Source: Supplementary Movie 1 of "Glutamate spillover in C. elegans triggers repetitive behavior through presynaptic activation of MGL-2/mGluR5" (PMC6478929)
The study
The authors study how clearance of the neurotransmitter glutamate by glia affects behaviour in the nematode Caenorhabditis elegans. They compare wild-type worms with worms lacking the CEPsh glia or the glutamate transporter GLT-1, using locomotion tracking and imaging of a neuron.

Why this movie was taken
It is the wild-type reference for the locomotion recordings. First-day adults (20 to 40 per plate in the methods) were put on an agar plate without food, left for 20 min, then filmed at 2 frames per second; the movie plays at 5X speed. Single panel, worms pale on black, no fluorescent marker. Overlays come from tracking software that infers each worm's state with a Hidden Markov Model: green is forward movement, red backward, blue a turn; a magenta circle marks reversal onset. The legend does not explain the dots and arrows, the intermediate colours such as orange, or worms without an overlay. No clock or scale bar is visible in the frames supplied.

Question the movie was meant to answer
How do wild-type worms move on a plate without food, and when and how often do they change direction?

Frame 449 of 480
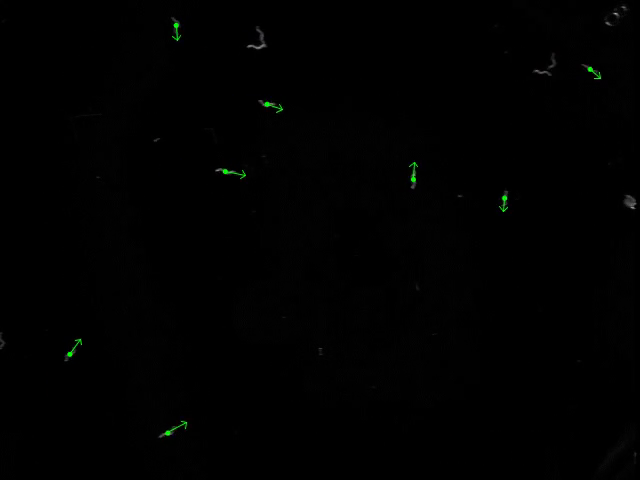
These are wild-type adult worms crawling without food, each choosing between forward runs, reversals and turns. From other work, body-wall muscles bend the body in travelling waves. The interneurons AVB and PVC promote forward crawling, AVB through B-type motor neurons, while AVA, AVD and AVE promote backing, AVA through A-type motor neurons (PMC10374624). Glutamate from sensory neurons and interneurons helps trigger that switch, and the four CEPsh glia, which wrap the nerve ring, carry the transporter GLT-1 that clears it. None of these cells is visible here; behaviour is the readout, and this strain sets the normal rate and timing of direction changes against which worms lacking the glia or GLT-1 are judged.

At this moment all eight tracked worms are scored as running forward, with no reversal onset or turn marked. Their arrows, presumably headings, point different ways, so nothing suggests a shared attractant. In other studies, worms off food for more than about 15 minutes shift from local search with frequent sharp turns to longer dispersal runs (PMC4358340), though not every worm shows a clear switch (PMC12310198). This snapshot fits dispersal, but one frame cannot give a reversal rate. Two V-shaped outlines near the upper edge lack overlays. Each is a pair of worms whose paths have crossed: in the preceding seconds all four were scored as forward, and in each pair one worm ran head-first into the rear body of the other. Neither pair can be scored while the bodies touch.

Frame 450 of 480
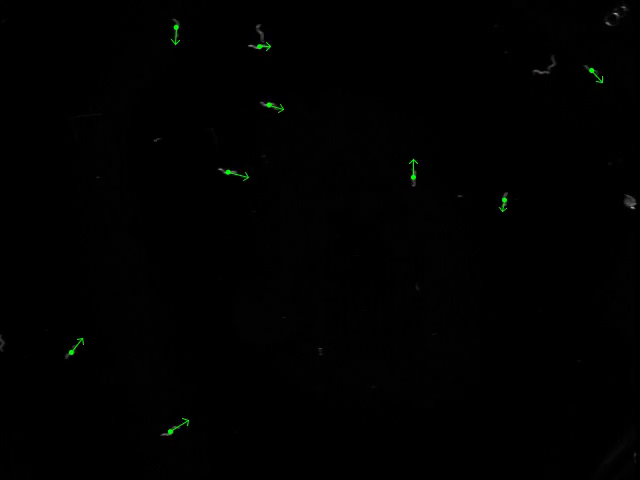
The forward-running state holds across the population: all eight worms tracked before keep crawling the way their arrows pointed, each advancing roughly a tenth of a body length. If every recorded frame was kept, this interval is half a second, and the pace fits ordinary off-food crawling in other studies. The forward circuit (AVB, PVC and the B-type motor neurons) is probably still dominant in each worm, with glutamate drive onto AVA-type neurons too weak to start a reversal.

One touching pair now parts into two worms, one above the other. The lower worm regains an overlay and is scored as forward, with a short arrow, along the heading it held before contact. This is the tracker picking up a newly separated animal, not evidence that it has just begun a run; it met its neighbour's body head-first and neither has backed away. The other pair stays joined and unscored, but its upper worm keeps pressing toward the partner's tail, so no recoil from contact is visible there either.

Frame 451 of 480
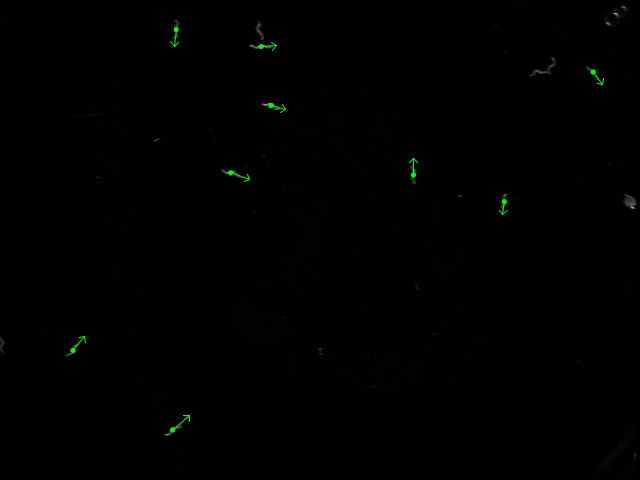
The forward state persists: all nine tracked worms keep crawling ahead, again by roughly a tenth of a body length, with no reversal onset or turn marked. AVB and the B-type motor neurons are probably still sending bends from head to tail. A few arrows swing by several degrees, most clearly in the lowest worm. That animal had already been curving in the same sense for several seconds, so it is probably steering along a shallow arc, with undulation adding sway to it, rather than making a scored turn.

The two recently separated worms are moving apart: the lower one advances and its arrow lengthens, while the unscored upper one crawls away on the heading it had before contact. If arrow length reports a smoothed speed, the lengthening may reflect its track filling in rather than acceleration. In the pair still touching, one worm extends away from the junction while the other, approaching nearly at right angles, keeps moving in. Judged by their forward scores before contact, both are still travelling head-first, and the incoming head is starting to slide past its partner's tail.

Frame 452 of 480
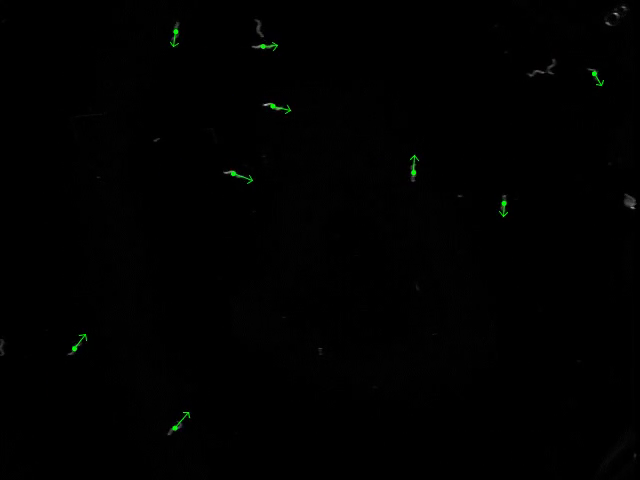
The forward state continues in all nine tracked worms: each again gains roughly a tenth of a body length along its heading, and none is marked with a reversal onset or turn. The two neighbouring worms left of centre show the mechanism best. In each, the rear body goes from nearly straight to arched while the animal advances, as expected when a bend that began near the head reaches the tail. B-type motor neurons are probably passing that bend backward; in other work their proprioception is crucial for propagating the wave from head to tail (PMC10374624).

The unscored worm near the upper edge draws further from its former neighbour, at a pace similar to the tracked worms. It keeps the heading on which it was scored as forward before contact, so it is probably crawling head-first. In the remaining pair, the partner moves outward and the incoming worm's front end now projects clearly past the partner's tail, so the V has become a fork. Its head has brushed along the tail and carried on, with no visible recoil. Across these few frames, no switch in command state is visible in any animal, scored or not.

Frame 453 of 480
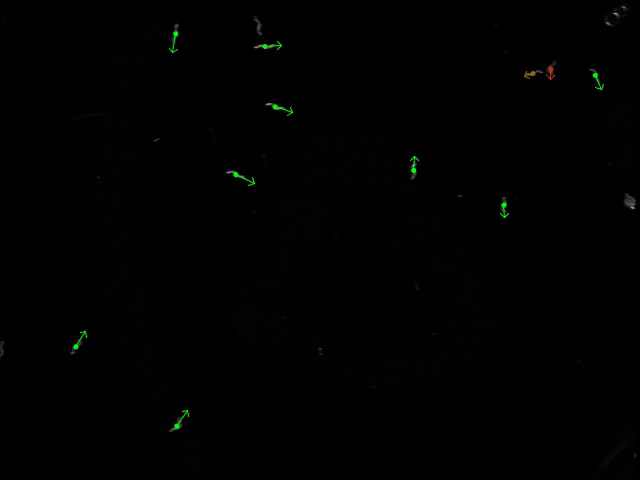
The touching pair near the upper edge has separated, and the worm that ran into its partner's tail is now scored as backward, the first such score in these notes. Its motion does not support a switch: it keeps travelling in the direction in which it was scored as forward for about 10 s before contact, at about the same pace, with the same end leading. Head and tail were therefore probably swapped when tracking restarted on the new track, which has no reversal-onset mark. If so, B-type motor neurons are still driving this worm, and the score says nothing about AVA. In other work, nose touch makes worms reverse through the sensory neurons ASH (PMC2729924), but this animal's head slid past the tail without an immediate retreat.

Its partner also continues on its pre-contact course, tail now free of the other's head, with an intermediate score that the legend leaves undefined and that may reflect the same uncertainty about head position. Their arrows differ because their paths crossed. The nine other tracked worms continue forward, so nothing suggests a plate-wide stimulus.

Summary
Each wild-type worm crawls when motor neurons drive bends along its body-wall muscles. From other work, AVB and PVC support forward runs, AVA, AVD and AVE support backing (PMC10374624), and glutamate, cleared partly by glial GLT-1, influences the switch. None of these cells is visible.

The frames (449–453) span about 2 s if no recorded frame was dropped, roughly 224–226 s into filming. Eight worms were scored as forward throughout, and a ninth regained its score at frame 450 as it separated from a neighbour. Each advanced about a tenth of a body length per frame, near 0.2 body lengths per second, while some bodies changed curvature as expected of a travelling wave. Forward drive was probably dominant in these animals. At frame 453 a second touching pair separated: one worm was scored as backward and the other as an undefined intermediate state. Both kept the courses they had held while scored forward before contact, so the backward score is probably a head–tail swap. No reversal onset or turn was marked. I could not see a plate-wide stimulus, a command-neuron switch or any glutamate effect.

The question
The movie answers this partly. In these frames, off food, wild-type worms ran forward at a steady pace in differing directions, and no worm visibly changed to backing. That fits the dispersal-like runs described in other studies (PMC4358340).

About 2 s, or some 18 worm-seconds of scored forward crawling, is too little to estimate a reversal rate. The whole 4-min file does better: it marks 18 reversal onsets, the last at frame 404, in about 45–48 worm-minutes of tracking. That is roughly 0.4 per worm per minute, so none in these frames is what chance predicts. By the same count the companion recordings gave about 1.6 per worm per minute for worms without CEPsh glia and 1.5 for *glt-1* mutants. This is one recording each, and onsets while worms touch or are wrongly oriented are missed. It supports rare direction changes in wild type, but does not itself show that glutamate is the cause.

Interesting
First, the lowest worm and the one nearest the right edge each swung their heading by about 25 degrees over frames 449–453 while still scored forward. For the lowest worm this is sustained steering: across the surrounding frames its path kept curving the same way, by some 160 degrees in about 22 s. The right-edge worm curved one way and then the other, so its swing is less certain. Silencing head motor neurons such as SMDD, which coordinate steering (PMC6010301), would test whether they set such arcs.

Second, the forward worms differed in pace, by about 1.7-fold between slowest and fastest. Both lasting and momentary differences seem to contribute: the fastest stayed fast for about 25 s around these frames, whereas the slowest was in a dip of about 10 s and regained its earlier pace. Following each worm for minutes and comparing within- and between-worm variance would test it.

Third, in both touching pairs one worm met another's rear body head-first, yet none backed away on contact. The worm scored as backward slid past its partner's tail at unchanged pace; only about 3 s after these frames did it stop, retreat, coil and leave in a new direction. That delayed retreat could be spontaneous or a late effect of contact, and one case cannot decide. Forward crawling may outweigh gentle contact with another worm. Higher-resolution head tracking, single-worm controls and touch-defective or *glr-1* mutants would test it.

